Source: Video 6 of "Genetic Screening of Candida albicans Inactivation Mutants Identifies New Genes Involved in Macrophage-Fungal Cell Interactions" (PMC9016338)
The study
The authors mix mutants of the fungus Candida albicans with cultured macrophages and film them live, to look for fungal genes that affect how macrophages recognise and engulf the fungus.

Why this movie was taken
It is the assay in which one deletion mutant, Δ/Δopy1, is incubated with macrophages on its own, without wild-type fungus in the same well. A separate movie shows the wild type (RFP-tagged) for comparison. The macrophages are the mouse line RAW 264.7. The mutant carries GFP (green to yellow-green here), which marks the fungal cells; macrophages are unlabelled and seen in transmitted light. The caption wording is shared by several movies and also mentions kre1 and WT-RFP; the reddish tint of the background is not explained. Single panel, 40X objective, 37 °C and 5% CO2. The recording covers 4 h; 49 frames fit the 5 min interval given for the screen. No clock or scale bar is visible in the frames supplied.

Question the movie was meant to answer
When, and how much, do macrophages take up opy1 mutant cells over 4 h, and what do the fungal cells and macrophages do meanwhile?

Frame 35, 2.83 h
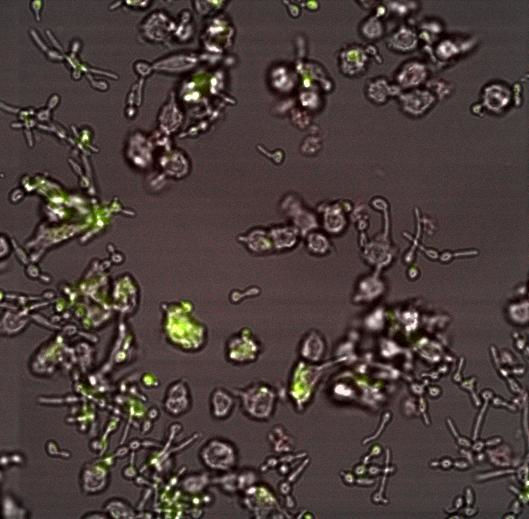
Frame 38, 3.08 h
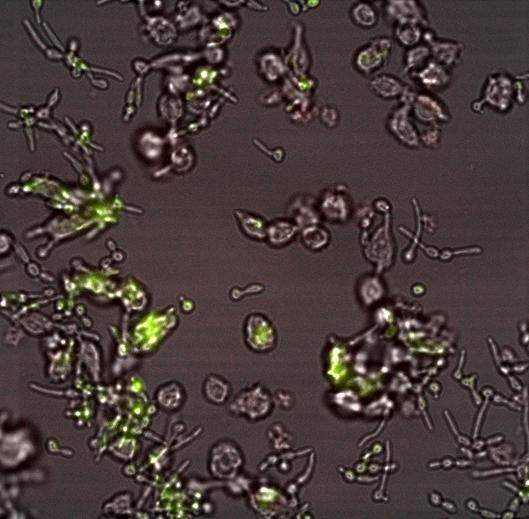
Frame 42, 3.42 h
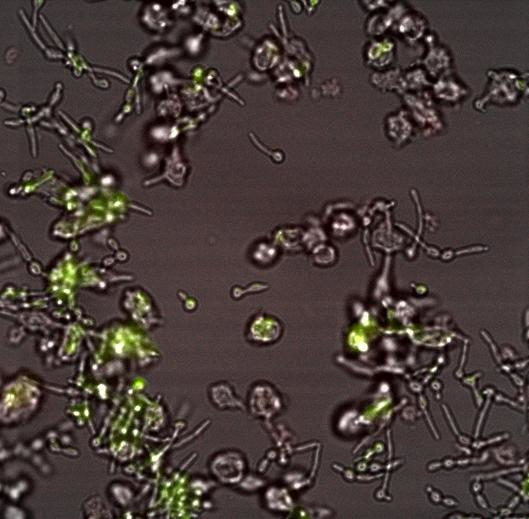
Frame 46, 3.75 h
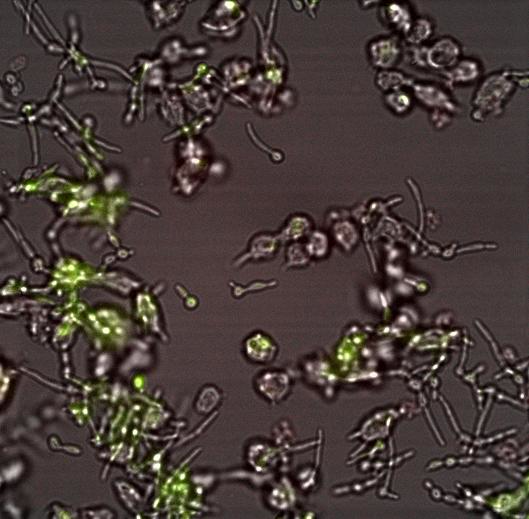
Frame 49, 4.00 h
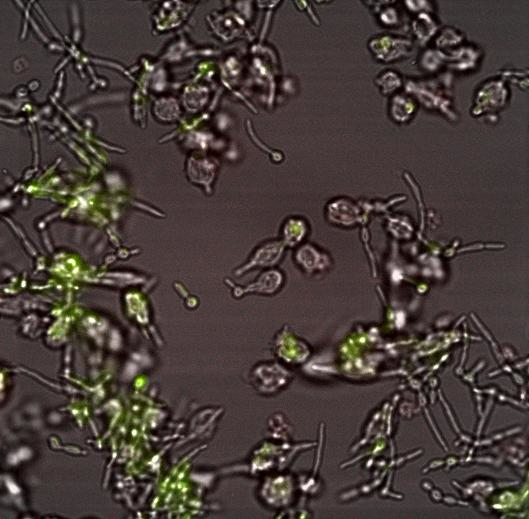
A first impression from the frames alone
A loaded macrophage changes from round to spindle-shaped, and filaments then project from both of its ends: possible hyphal growth inside an intact cell. Seen: at 3.08-3.25 h this macrophage is roundish with patchy GFP inside. From 3.42 h it elongates and its GFP becomes a long streak. By 3.75-4.00 h thin GFP-poor filaments project at the upper and lower ends, with two parallel ones below at 4.00 h. The outline stays sharp and the GFP is retained. The notes do not follow this cell. Established: Candida can form hyphae in phagosomes, then stretch and leave the host cell. Inference: this may be the only case here where hyphae emerge from a cell already carrying fungus, apparently without immediate lysis. The alternative is that the macrophage stretched along hyphae already present beside it, as another macrophage did at right.

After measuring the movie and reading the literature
Fungal filaments stick out of an intact-looking macrophage
In the last 35 minutes one macrophage already carrying Candida stretches into a spindle and filaments appear at both its ends while it stays sharply outlined, most likely the already known way that growing Candida stretches and leaves its host, although this movie cannot show where the filaments began.

Candida albicans swallowed by macrophages can grow filaments that stretch or break their host. The first reader asked whether one macrophage in the opy1 movie showed this without bursting.

What cannot be tested comes first. The movie has one focal plane, no membrane marker and no viability dye. It cannot show that the filaments began inside the cell, or that the cell survives. All statements concern one macrophage.

The event is there, with corrections. A fluorescent macrophage is followed from about frame 26. Its aspect ratio rises from 1.38 at frame 39 to 1.89 at 41 and 2.6-2.8 at 45-47 (including part of a filament), then falls to 2.02 at 49; segmentation failed in 9 of 16 frames. Stubs appear at the lower end from frame 42 and the upper end from 43-44. Between frames 46 and 49 stubs and body shift left by 5-9 px, while a stationary yeast nearby moves 0.7 px the other way. The stubs are thus attached to the cell.

Some evidence is unhelpful. The tips separate unevenly from 43 to 65 px, about 0.33 px/min per tip, similar to or slower than three free hyphae at about 0.4-0.5 px/min. The body shortens at the end, so part of the exposure may be retraction. The GFP streak is unmeasurable because colour is stored in coarse blocks, and the second 'parallel filament' may be a retraction fibre.

The best reading, at about 0.6, is growth of fungus inside or partly inside the cell: it was loaded for over an hour and looked surrounded by bare background at frames 39-42. The chief rival, at 0.28, is a hypha that began outside and was partly engulfed: germ tubes touch this cell at frames 22-31.

It is neither unique nor opy1-specific. In this movie another macrophage carries a filament at one end. Spindles or one-ended filaments occur in all three other movies opened, including wild type alone, though only one such cell was followed and no two-ended emergence was traced there.

Nor is it new. The source paper says fungal cells grow out after 3 h, 'either breaking out or dramatically stretching the macrophage membrane', and that wild type and knock-outs break through in nearly 10% of engulfment events. Supplementary Figure 1 shows this field unmarked; Supplementary Figure 2 plots only uptake. Bain et al. 2012 filmed stretching, membrane retraction and survival. What remains is exit at two ends of a single cell, weakly supported.

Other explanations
1. The macrophage had partly engulfed, or stretched along, a hypha that began outside (0.28). For: germ tubes touch it at frames 22-31; the neighbouring hypha points at its upper end at 42-44; other macrophages here and in the kre1 movie lie along outside hyphae. Against: it has left the left-hand hyphae by frame 39; the neighbour's filament and the upper stub look separate from 44; no outside precursor of the lower stub was seen. A hidden link at frame 43 is not excluded.
2. A hypha above or below the cell (0.08). For: one plane, first blurred. Against: stubs move with the cell (a check control).
3. Macrophage projections only (0.04 for the blunt stubs; quite likely for the thin pointed tail). Against: blunt, parallel-sided, like nearby hyphae.

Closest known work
Nearest, PMC3430864 (opened): Bain et al. 2012, J774.1 macrophages. Hyphae extend inside macrophages, mostly ending in rupture; non-lytic tip-first expulsion in <1%; and one partly engulfed hypha extensively stretches a macrophage, whose membrane then retracts from the hypha while the cell stays viable. Nearly the same sequence. Left over here: RAW 264.7, the opy1 strain, and stubs at both ends of one cell, with viability untested.
PMC4324242 (opened in part): CAI4 hyphae grow as efficiently inside phagosomes as outside in its comparison; scores actin at hyphal entry/exit points.
PMC6134096 (opened in part): hyphal growth stretches and ruptures the phagosome membrane; not whole-cell shape.
PMC5897098 (opened in part): open phagosomes on partly engulfed hyphae, with reduced growth; fits the chief rival and the similar-or-slower rate here.
PMC8053999 (abstract only): macrophages fold hyphae; no folding seen here.

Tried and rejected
Cell segmentation in all frames: failed in 9 of 16. GFP streak length: rejected, coarse colour blocks. Patch-texture test of filaments present beforehand: contaminated. Growth faster than free hyphae as a sign of something special: not so. Upper stub as the neighbour's hypha: separate from frame 44, hidden link at 43 not excluded. Stage drift: excluded with a stationary yeast. opy1-specific: not supported, one-ended cases in all three other movies. 'Only case in this movie': not supported.

